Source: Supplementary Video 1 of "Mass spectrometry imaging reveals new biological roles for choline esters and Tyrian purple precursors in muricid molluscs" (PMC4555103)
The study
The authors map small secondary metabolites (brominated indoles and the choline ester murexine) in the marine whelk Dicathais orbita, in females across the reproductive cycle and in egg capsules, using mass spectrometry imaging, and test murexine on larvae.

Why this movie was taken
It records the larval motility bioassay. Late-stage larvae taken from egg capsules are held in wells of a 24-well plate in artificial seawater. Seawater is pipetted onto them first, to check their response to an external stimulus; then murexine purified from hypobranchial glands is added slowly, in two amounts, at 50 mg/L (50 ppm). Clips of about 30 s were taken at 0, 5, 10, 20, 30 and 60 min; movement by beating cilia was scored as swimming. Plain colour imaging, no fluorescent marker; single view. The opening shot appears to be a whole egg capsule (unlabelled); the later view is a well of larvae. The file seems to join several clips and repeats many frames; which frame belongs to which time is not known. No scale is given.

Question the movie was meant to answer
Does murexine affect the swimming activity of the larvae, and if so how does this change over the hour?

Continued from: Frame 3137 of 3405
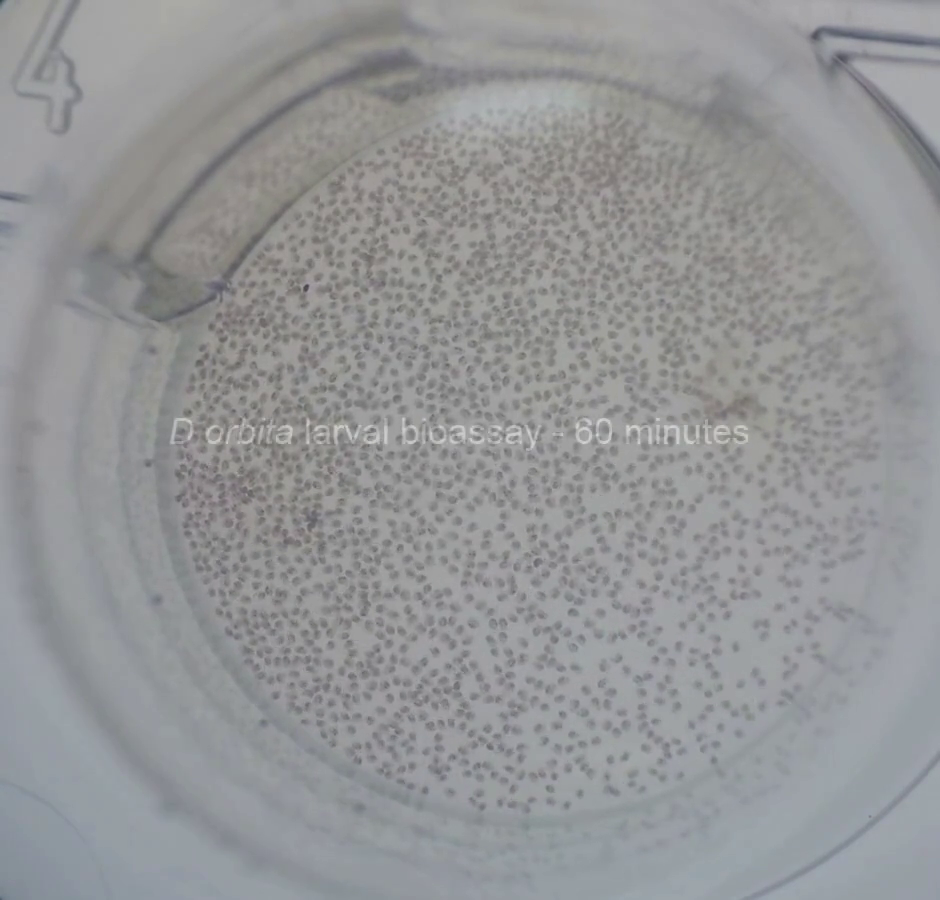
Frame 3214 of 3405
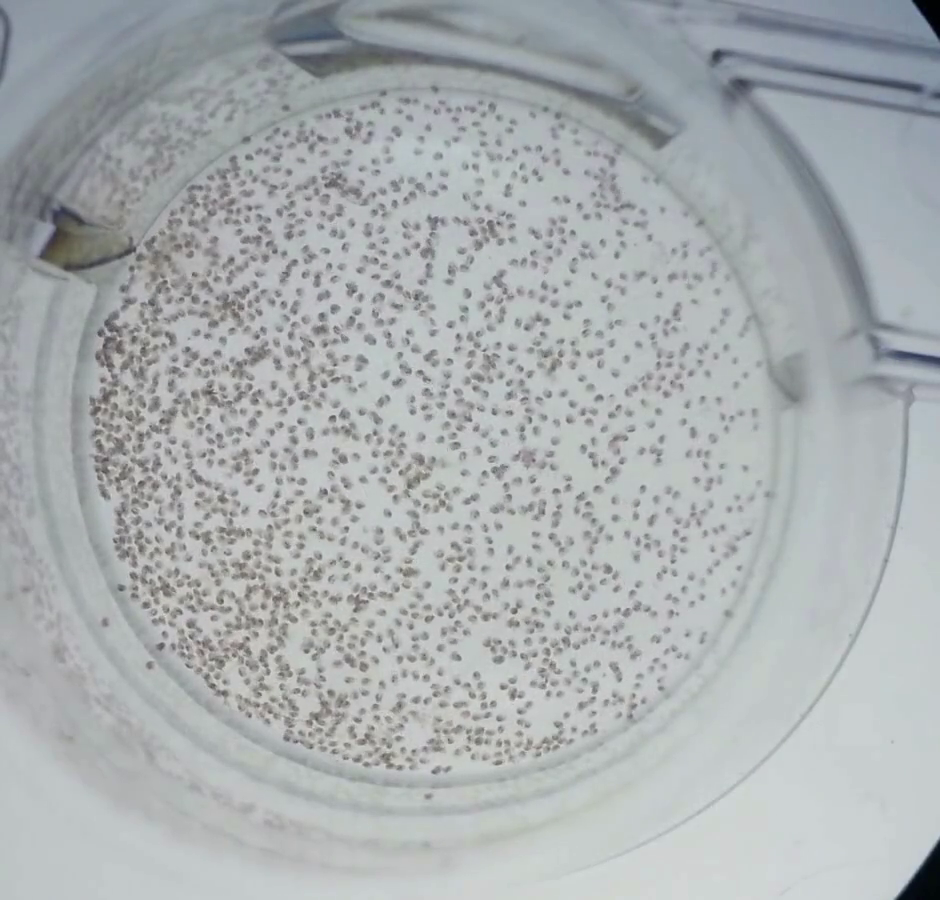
By 60 minutes the larvae are moving widely from the moment the clip fades in: fewer than two in five hold position over six frames, against about four in five at 30 minutes. Swimming has therefore returned in many more animals during the unfilmed half hour.

They have also gathered unevenly again, with a dense band along one side of the well thinning toward the opposite wall, where the 30-minute clip had ended with fairly even spacing. Active larvae could have gathered there toward light or shade, but a tilted well, circulation or handling could do the same.

Many larvae touch in short chains and small clusters, even in the middle. Such contacts were also common in the untreated well, so in a moving crowd they are probably chance encounters rather than animals stuck together. Brighter exposure and a new camera angle sharpen the bodies. Whether this activity is sustained needs the rest of the clip.

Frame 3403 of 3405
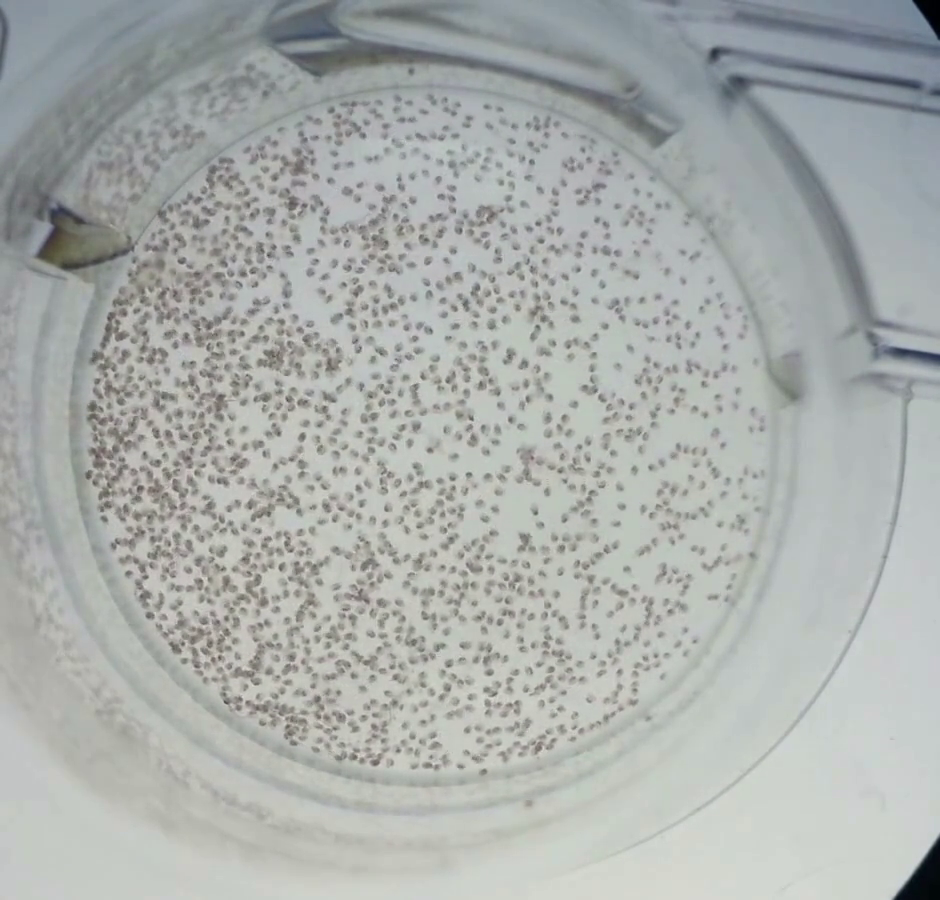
Most larvae are swimming again at 60 minutes. Throughout the clip only about 39% hold position over six frames, and by its end the old arrangement is lost. This is far more movement than at 5, 10 or 30 minutes, but somewhat less than before treatment, when 15–20% held position, so recovery looks substantial and perhaps incomplete. Bodies appear about the same size as in the opening clip, so magnification does not explain the difference.

Neighbours change across the whole well, including the centre. Chains and clusters break up, and bare patches in the crowd open, fill and reappear elsewhere. Larvae next to each other move in different directions, which points to velar cilia rather than a shared current. A small clump near the centre stays put, so neither camera nor plate movement explains this. The dense side persists despite the mixing, as if swimmers keep returning there, perhaps toward light or shade.

The larvae had therefore been reversibly quieted and not killed. If murexine did it, the ester may have been hydrolysed or diluted, or its receptors may have recovered. Playback speed may differ between clips, and no untreated well is shown, so the extent of recovery is approximate.

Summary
The *Dicathais* capsule holds a moving brood behind an intact wall (frames 1–134). Over a thousand separate larvae then swim in a well (from about frame 205). Veligers swim by beating cilia on the velum; in mollusc larvae acetylcholine generally slows or arrests this beat (PMC7017327), so murexine, a cholinergic ester, might too.

Near time 0, larvae are restless: only 15–20% hold position over six frames. One pipetting, probably seawater, sweeps them aside (about 270–315) without slowing them. A second, tinted and probably murexine (about 523–570), is followed at once by about half holding position. After a small rebound (about 760–1065), stillness spreads from the far side into the wall crowd: about 80% by 1429, 93% by 1709 and 98% from about 1950 to 2360.

At 5 min (2437–2612) about 94% hold position, and at 10 min (2696–2871) about 95%. At 30 min (2948–3137) about 81% do, and at 60 min (3214–3403) only about 39%, with neighbours changing across the whole well.

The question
The movie shows swimming activity falling strongly after the second addition and then returning. Seawater alone did not slow the same larvae, the decline was gradual and nearly complete within the opening clip, it lasted through 5 and 10 min, movement was partly back at 30 min, and most larvae moved again at 60 min, though fewer than before treatment. This fits murexine acting as a reversible relaxant or paralytic rather than a lethal toxin. A few larvae creep throughout, so suppression is not absolute.

Limits remain. Neither addition is labelled when made, the second also brought a bubble and a harder jet, cilia are not resolved, and no untreated well is followed for the hour. Playback speed may differ between clips and frames repeat, so comparisons between time points are approximate; the decline within the opening clip does not depend on them. Half of the picture at 10 min is frozen by encoding for much of the clip and was left out of that figure. Where in the nerve, muscle or cilia murexine acts is not shown.

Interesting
1. Quieting is uneven: larvae away from the crowd stop first (over 90% still by frame 1429, when only about half of the crowd is), and the last movers lie along the wall where tinted water collects. The pattern is clear, its cause is not; uneven mixing, larvae sharing the dose in a dense crowd, or slow fluid carrying inactive animals could each explain it. Repeating the test with a dye-marked, well-mixed dose and low larval density would separate these.

2. Suppression wears off between 10 and 60 min, while animals stay in the same well. The return is clear, but whether the ester is hydrolysed, diluted or its receptors recover is a guess. Measuring murexine in the water over the hour, and transferring quiet larvae to clean seawater, would tell.

3. The capsule is pink, although pink or purple egg masses in this species are typically inviable and healthy ones yellow (PMC3705410). Yet its contents move, so a live late-stage brood can apparently be pigmented. Confidence is moderate, as single larvae are not resolved and the well may hold a different brood. Staging and viability counts in capsules of different colour, with chemical analysis of wall, fluid and larvae, would test this.

